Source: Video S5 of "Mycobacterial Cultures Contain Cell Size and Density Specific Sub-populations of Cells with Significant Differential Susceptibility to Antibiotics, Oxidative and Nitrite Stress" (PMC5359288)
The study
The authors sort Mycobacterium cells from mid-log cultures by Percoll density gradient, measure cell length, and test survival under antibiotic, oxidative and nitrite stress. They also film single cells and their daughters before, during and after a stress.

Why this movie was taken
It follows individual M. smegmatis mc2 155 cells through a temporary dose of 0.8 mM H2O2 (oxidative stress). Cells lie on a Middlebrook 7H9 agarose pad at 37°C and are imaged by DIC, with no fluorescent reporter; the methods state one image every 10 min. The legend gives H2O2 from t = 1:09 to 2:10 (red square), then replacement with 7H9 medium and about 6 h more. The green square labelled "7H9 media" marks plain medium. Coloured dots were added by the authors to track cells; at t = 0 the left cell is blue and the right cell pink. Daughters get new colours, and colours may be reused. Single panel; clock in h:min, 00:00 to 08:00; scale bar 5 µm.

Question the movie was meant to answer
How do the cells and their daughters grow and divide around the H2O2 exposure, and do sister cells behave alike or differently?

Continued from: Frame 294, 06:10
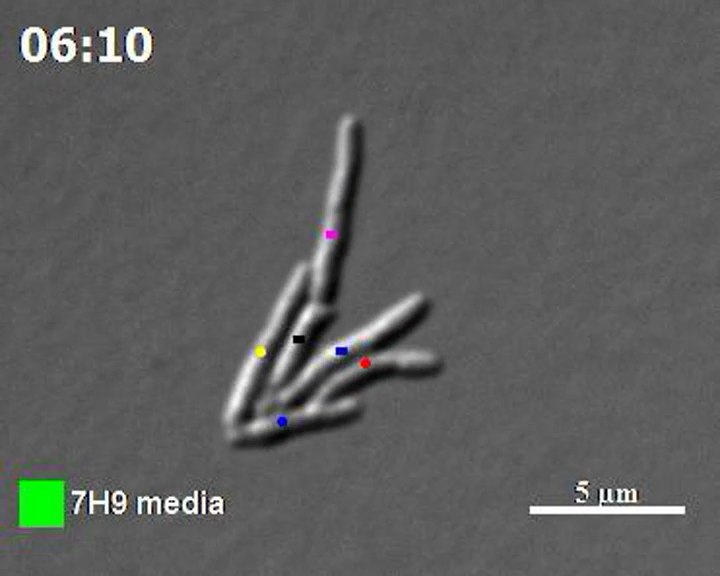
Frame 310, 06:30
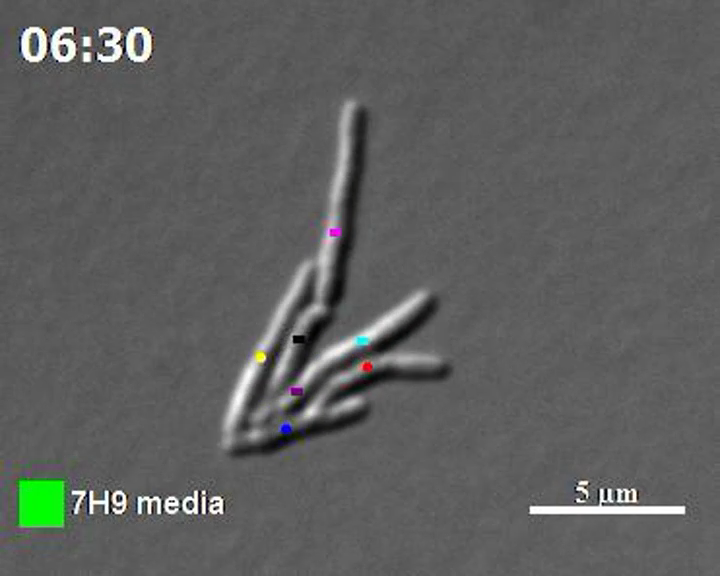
The blue-square cell has probably divided between 06:20 and 06:30, about 5 h after its birth in peroxide and roughly 1 h 20–40 min after its longer sister. The authors now mark an outer cyan-square and an inner purple-square daughter, and the mother's gentle curve deepens into a bow between them. No clear gap or sharp V appears; tightly packed neighbours may restrain the snap, so daughter lengths are uncertain. This cell thus recovered the ability to divide, only later. Small birth size could account for the delay, as could unequal damage.

The other cells keep growing. The pink-square cell gains about 0.5 µm, again almost entirely at its inherited free pole. The yellow and blue-circle sisters push their touching new ends about 0.3–0.4 µm outward.

The red-marked cell extends its outer pole about 0.3 µm but remains undivided at about 5 h 30 min. Its outer notch is smoother, weakening my suggestion of a division site. The black-square cell's outer tip now hooks against the pink-square cell, probably bent by crowding.

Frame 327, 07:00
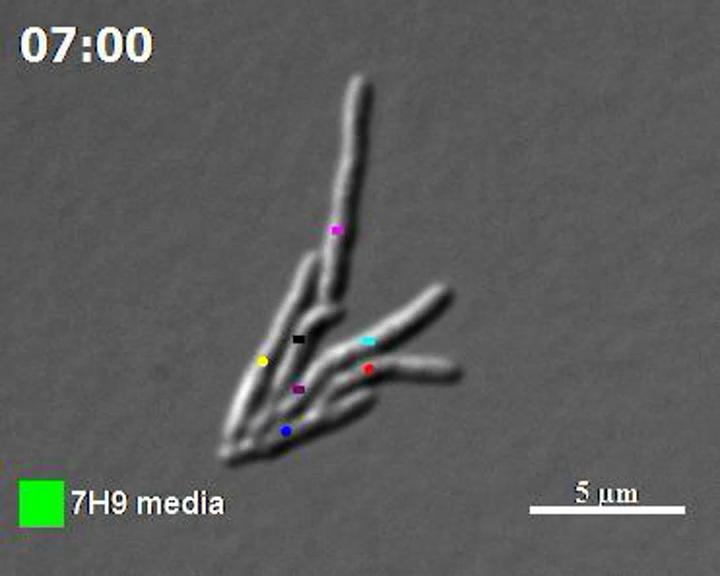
Most cells keep lengthening in plain 7H9 with no clear new division, nearly five hours after peroxide removal, so wall synthesis is well sustained. The pink-square cell adds about 0.7 µm, mostly at its inherited free pole, and now measures about 7.3 µm. That is roughly its mother's length at division, although the cell is only about two hours old. It looks slightly wavy partway along its outer part, but no septum is resolved.

The yellow cell gains perhaps 0.6–0.7 µm and its blue-circle sister about 0.4 µm, with both ends of each shifting outward. This is compatible with growth at both poles, though sliding still complicates the assignment.

The black-square cell's hooked tip extends under the pink-square cell's inner end, suggesting that growth against a neighbour is bending the rod.

The cyan-square and red-marked cells each advance their outer poles by about 0.4–0.5 µm. The red-marked cell remains undivided at about 6 h, so its division lags while its growth continues. The cyan- and purple-square sisters still show no clear gap.

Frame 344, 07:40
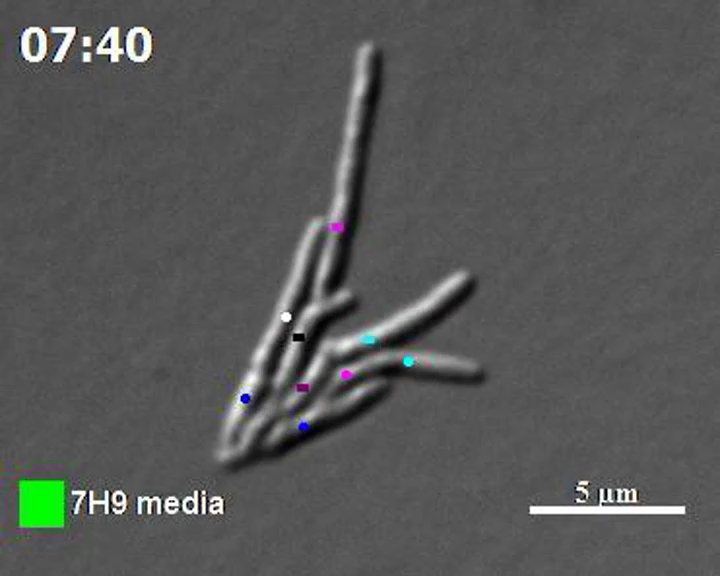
The red-marked cell has now probably divided, between 07:00 and 07:20, about 6 h 10 min after birth and nearly twice its longer sister's cycle. The authors mark cyan-circle outer and magenta-circle inner daughters, but DIC shows only a smooth curve without a V. All four cells present during peroxide have therefore apparently divided afterwards, the shorter sister last in both pairs; smaller birth size and stress damage remain inseparable.

The yellow cell then divides between 07:20 and 07:40, after about 3 h 20 min. A new notch separates a white-marked daughter of about 5 µm from a blue-circle one of about 3 µm. Born after peroxide, it matched its mother's cycle, suggesting no lasting delay in this branch.

Its original blue-circle sister may have divided too. It was a rod of about 5.5 µm reaching the colony's base at 07:20; now only a little over 4 µm is clear, ending about 1.5 µm short behind a kink. An unmarked inner daughter would explain this, though a neighbour may be covering that end.

The white daughter's inherited pole advanced about 0.9 µm while the opposite new end barely moved, favouring old-pole growth. The pink-square cell, over 8 µm, exceeds its mother's division length yet stays undivided. A kink now opens between the cyan- and purple-square cells, supporting their earlier division.

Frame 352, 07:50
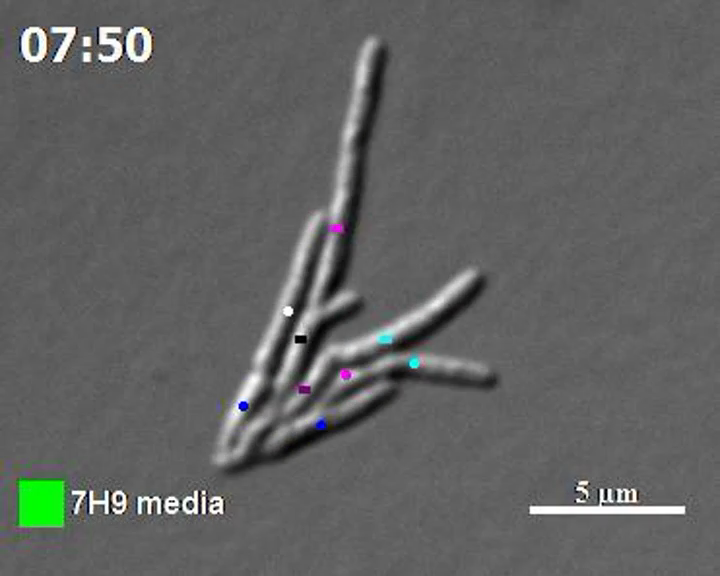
The microcolony keeps growing in plain 7H9, about 5 h 40 min after peroxide removal, and no new division is marked in these ten minutes. Outer poles move away from one another on several sides, so stage drift cannot explain the expansion. The cyan-square, cyan-circle and lower blue-circle cells advance their outer ends by about 0.3–0.4 µm, the pink-square and white-marked cells by about 0.2–0.3 µm. Part of this may be pushing by inner cells rather than each cell's own extension.

The cyan- and magenta-circle sisters now meet at a more angular bend than the smooth curve at 07:40, modestly strengthening their division call. Crowding may hide a V-snap, or they may have separated in line.

The pink-square cell, over 8 µm, looks wavier in its outer half but has not separated. A septum is possible, though a similar narrowing in its mother was not one. The lower blue-circle cell, born about 3 h 30 min ago, now shows a rounder inner end with a dark gap between it and the piece at the base. This strengthens the case that it has divided without being marked, although a covered end still cannot be excluded.

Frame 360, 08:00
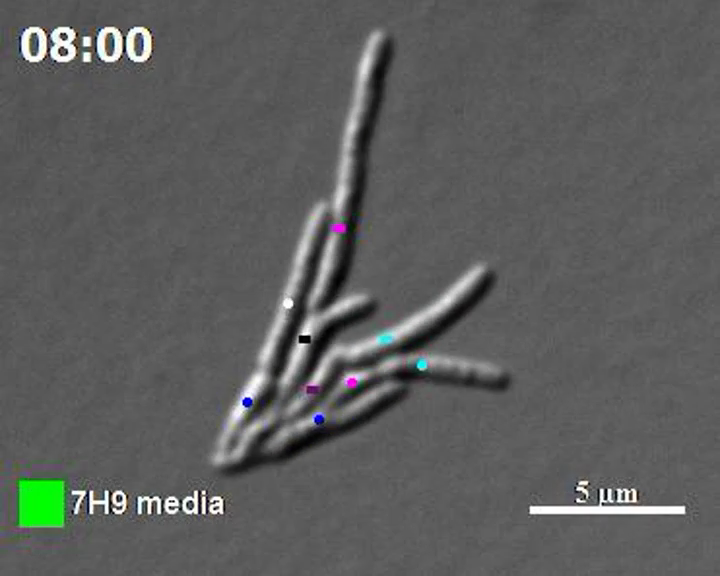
The colony ends the movie still growing in plain 7H9, with no new division marked in these last ten minutes. The touching inner poles at its base stay put while the outer poles spread, by about 0.2–0.35 µm for the cyan-square, cyan-circle, pink-square and lower blue-circle cells. The bend between the cyan- and purple-square sisters also moves outward, so the inner purple-square cell is probably lengthening and pushing its sister. The black-square cell's hooked tip reaches further past its neighbour into open agarose.

Two founders have become nine marked cells, and perhaps a tenth where the lower blue-circle cell's inner end stays detached from the piece at the base; no lysis was seen. All four cells exposed to peroxide apparently divided afterwards, in about 3 h 20–30 min for the longer sisters but 5 h and 6 h 10 min for the shorter ones. Sisters thus recovered alike in survival but not in division timing. With two pairs and no unstressed control here, birth size, pole inheritance and unequal damage cannot be separated.

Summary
M. smegmatis* builds wall mainly near its poles, then separates daughters by a sudden break, often at unequal lengths. Two rods grew slowly in plain 7H9 (4–6% in 49 min; about 0.5 µm per hour for the longer). The shorter divided by 00:59, and the longer by 01:30, about 20 min into H2O2, probably after its septum had formed. All four cells stayed intact through exposure (01:09–02:10). The clearest one gained only about 0.1 µm in 50 min, so elongation slowed strongly. Oxidative damage, detoxification and repair are invisible in DIC.

Growth was returning by 03:10, clearest in the older green cell, and by 03:50 was plain in all four. Completed divisions followed at about 04:20 and 05:10, probable ones by 06:30 and 07:20, and a second-generation one by 07:40. As crowded rods extended, they pivoted, slid and bent one another. By 08:00 two founders had become nine marked cells, perhaps ten, without visible lysis, so this dose was sublethal for this small lineage.

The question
The movie answers partly. Sisters behaved alike in surviving, regrowing and apparently dividing, but differed in timing. In both exposed pairs the longer sister divided first: about 3 h 20 min against 6 h 10 min, and 3 h 30 min against 5 h. Frames at 00:59, 01:30, 04:20 and 05:10 show the births and clear divisions. The slow siblings' divisions (06:30, 07:20) rest partly on the authors' markers and later bends. The first regrowth of the older pair was proportional to size (about 16% each from 03:10 to 03:50); the red cell fell behind only later.

Whether H2O2 caused the difference is unresolved. In the post-stress yellow and blue-circle pair the shorter cell may have divided unmarked at about the same time as the longer, so that pair cannot settle it. The paper's other movies suggest size matters. In Video S6 near-equal sisters under the same dose divided about 10 min apart; in Video S4 a 2.47 µm sister stayed undivided for over 8 h. But in unstressed Video S1 the longer of one unequal pair also divided first. There are few cells and little baseline.

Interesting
First, in each clearly seen division the longer daughter kept the outer, usually advancing pole. Asymmetric polar growth could set size and timing; I am fairly confident of the pattern, less of the cause. Pulse-chase with fluorescent D-amino acids, with and without *lamA*, would test it, alongside mock-treated sisters matched for birth length.

Second, the newer green-square cell regrew a narrower outer end, which lengthened from about 0.5 µm at 03:10 to about 2 µm by 04:50, close to what the whole cell gained; it then divided much nearer its inner end. Wall made at the old pole after washout is probably slimmer than older wall. DIC relief varies, so this is moderately secure. Labelling wall before H2O2 and again after washout would show whether the boundary matches.

Third, the pink-square cell exceeded 8 µm without visible separation, beyond its mother's roughly 7.3 µm. It was only about 3 h old, younger than its mother at division, so it may simply be growing fast (about 1.4 µm per hour), or a septum is hidden; I am sure of the length, not the reason. Time-lapse with FtsZ or Wag31 reporters and a membrane dye would distinguish them.

